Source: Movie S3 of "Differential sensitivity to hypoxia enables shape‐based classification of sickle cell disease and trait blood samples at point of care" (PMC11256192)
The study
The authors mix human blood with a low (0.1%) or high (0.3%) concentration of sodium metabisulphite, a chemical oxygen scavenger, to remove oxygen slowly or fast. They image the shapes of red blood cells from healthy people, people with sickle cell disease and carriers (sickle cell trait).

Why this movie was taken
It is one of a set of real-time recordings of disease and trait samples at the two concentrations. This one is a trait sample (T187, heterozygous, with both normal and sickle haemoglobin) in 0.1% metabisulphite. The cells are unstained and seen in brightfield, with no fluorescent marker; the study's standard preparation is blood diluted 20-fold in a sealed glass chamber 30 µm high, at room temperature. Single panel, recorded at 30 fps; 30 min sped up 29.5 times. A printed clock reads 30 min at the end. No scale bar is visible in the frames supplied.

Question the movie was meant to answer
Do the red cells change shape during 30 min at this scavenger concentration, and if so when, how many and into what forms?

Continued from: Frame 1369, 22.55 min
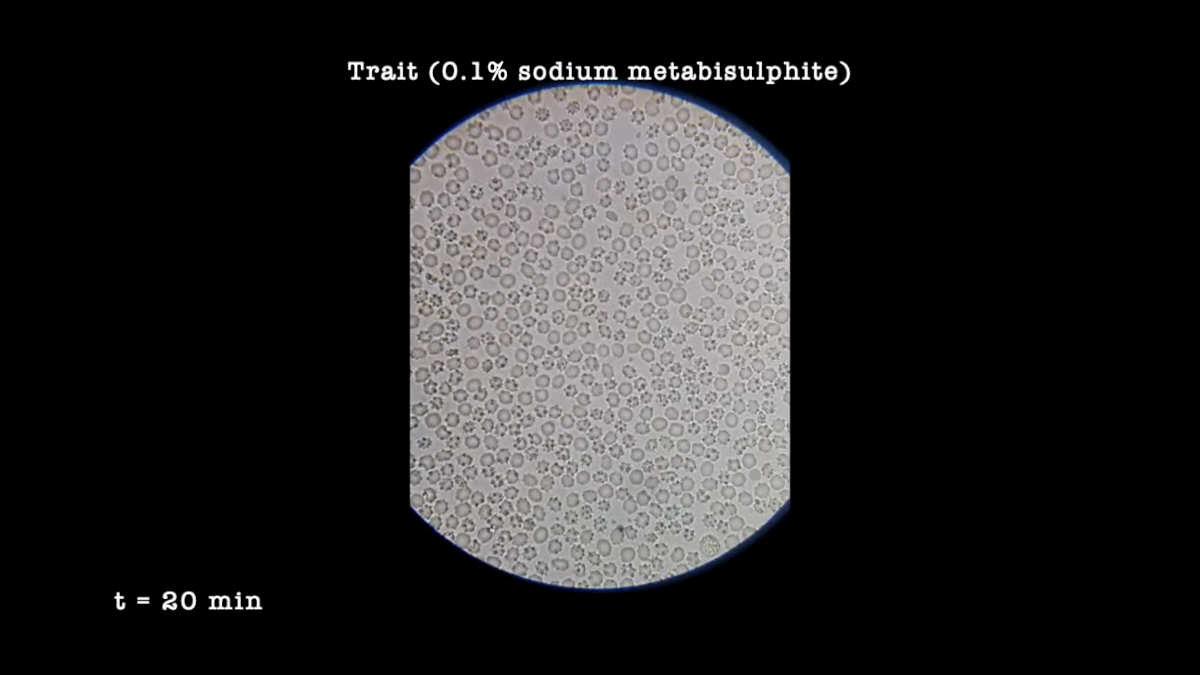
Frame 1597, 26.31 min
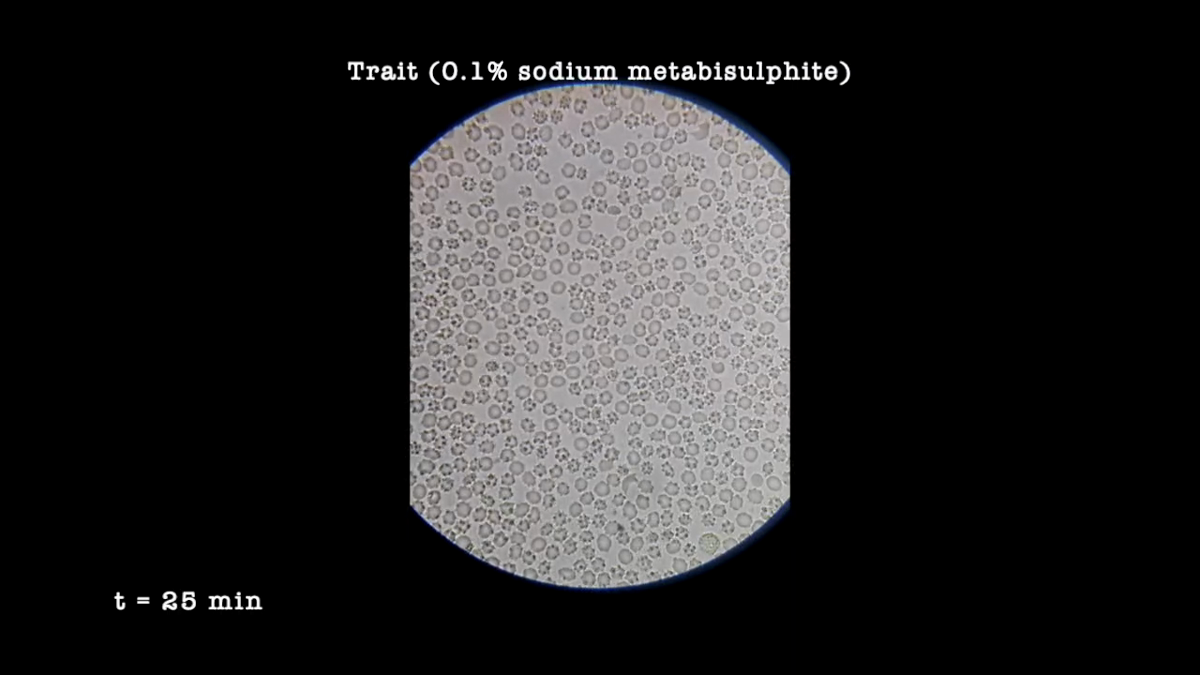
Two trait cells sickle in this interval, the first clear fibre-driven shape changes in the recording. At about 24 min a smooth disc in the lower field, which lay there quietly until then, bulges, hollows on one side and becomes a pointed crescent longer than the disc it replaced, within about 20 seconds. At almost the same time an echinocyte near the upper right edge loses its spicules, smooths out and spreads into a broad, ragged-edged half-moon. Both keep these shapes and lose the bright halo of their neighbours. Such abruptness fits a long silent delay followed by explosive fibre growth once nuclei form.

They are about two of some 560 cells in view. In other work the delay depends extremely steeply on a cell's haemoglobin composition and concentration (PMC7334536), so these may be the cells richest in sickle haemoglobin, but that is a guess. The rest remain discs or, in about three-fifths of cases, echinocytes. The C-shaped cell right of centre keeps its hollow without lengthening, so it stays uncertain.

The slim, bumpy cell in the upper field keeps its size as it turns. The probable white cell barely moves and looks rounder, perhaps because it is in sharper focus.

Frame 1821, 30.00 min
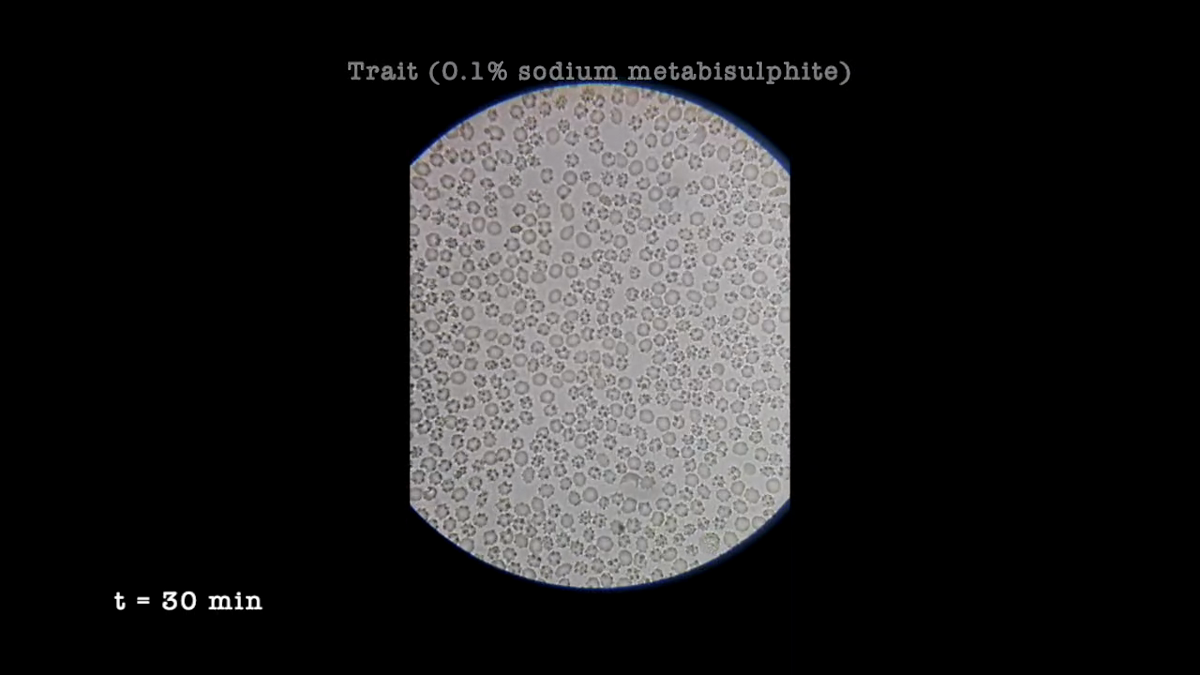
The trait cells finish the 30-minute recording with only rare sickling. The crescent in the lower field and the half-moon near the upper right edge keep their distorted outlines to the end, the crescent turning slowly without rounding up, as expected of cells held by stiff fibres. No wave of cells follows them. A slender, dark cell drifts in at the right edge during the last few minutes; it may be a third sickle, but its change of shape was not seen. The C-shaped cell becomes nearly round again, so tilting or cupping suits it better than fibres.

Nearly all other cells are discs or short-spiculed echinocytes, and the echinocytes now make up about two-thirds. At 0.1% metabisulphite, this sample therefore crosses the sickling threshold in well under 1% of cells by 30 min. Dilution by normal haemoglobin probably holds back the rest, although oxygen was not measured.

The slim cell in the upper field keeps swinging its long axis but stays the same length and width, as a cell elongated from the start would. A smooth, tapered cell nearby also keeps its shape without lengthening. To its left, a bumpy cell turns dark and slim only near the end, probably an echinocyte tipping on edge.

Slow drift continues, while the probable white cell holds its place.

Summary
Trait red cells carry normal and sickle haemoglobin together. When oxygen falls, sickle haemoglobin can assemble into fibres stiff enough to push out the membrane, while normal haemoglobin dilutes it and lengthens the delay before fibres nucleate. At the start, most cells are discs and a minority are scalloped. For about 24 min no cell clearly sickles. Then, nearly together, a smooth disc in the lower field becomes a crescent and an echinocyte near the upper right edge becomes a ragged half-moon, each within about 20 seconds. Both keep their shapes to 30 min, and no wave of cells follows. Other slim, notched or hooked candidates do not lengthen.

The commoner change is crenation. Spiculated cells rise from about a quarter in the first two minutes to nearly two-fifths at 8 min, half at 18 min and two-thirds at 30 min. Their short, even spicules suggest a membrane change, probably not fibre growth. Residual flow, strongest in the first minutes, rearranges cells but does not stretch them.

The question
The cells change shape, but very few sickle: two clear cases among about 560 in view, both at about 24 min, plus a slender cell that drifts in late and whose change was not seen. Far more turn into echinocytes, gradually and throughout. The percentages come from an image-texture measure and are approximate, but individually followed cells agree: about 35 went from smooth to spiculated and one went back, while the sharpness of fixed features hardly changed.

The paper's other movies help with the cause. A disease sample at the same 0.1% sickles widely by about 10 min, so this dose can remove enough oxygen, at least in that preparation. The same trait donor listed at 0.3% (its printed label reads 0.1%) shows its first sickles at about 6.5 min and many by 11 min, so these cells can sickle when oxygen falls faster. Normal haemoglobin and slow scavenging together probably explain the sparse result, but oxygen was not measured, and this is one field of one sample.

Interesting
1. The two sickling cells switch abruptly after about 24 quiet minutes. The events are clear; that these cells hold more or denser sickle haemoglobin is a guess, supported by the extreme sensitivity of the delay to haemoglobin composition and concentration (PMC7334536). One was an echinocyte, so crenation does not prevent sickling. Test: follow longer with oxygen measured, then stain the same cells for sickle haemoglobin and reoxygenate.

2. Discs become echinocytes over 30 min while adjacent cells stay smooth. Glass, medium or scavenger may expand the outer membrane leaflet or dehydrate cells, and cell age or hydration might set susceptibility. I am confident of the increase, not its cause. Test: count tracked cells without metabisulphite, in normal blood and in albumin-coated or plastic chambers.

3. A large granular cell near the lower right edge is first seen as a granular patch at the field margin by about 8 min, moves a little way in, is elongated at 15 min and round by 19 min, then holds its place. It may be a granulocyte that drifted or crawled in and adhered. Identity is moderately likely, activation speculative. Test: nuclear and CD66b staining with time-lapse, with and without scavenger.

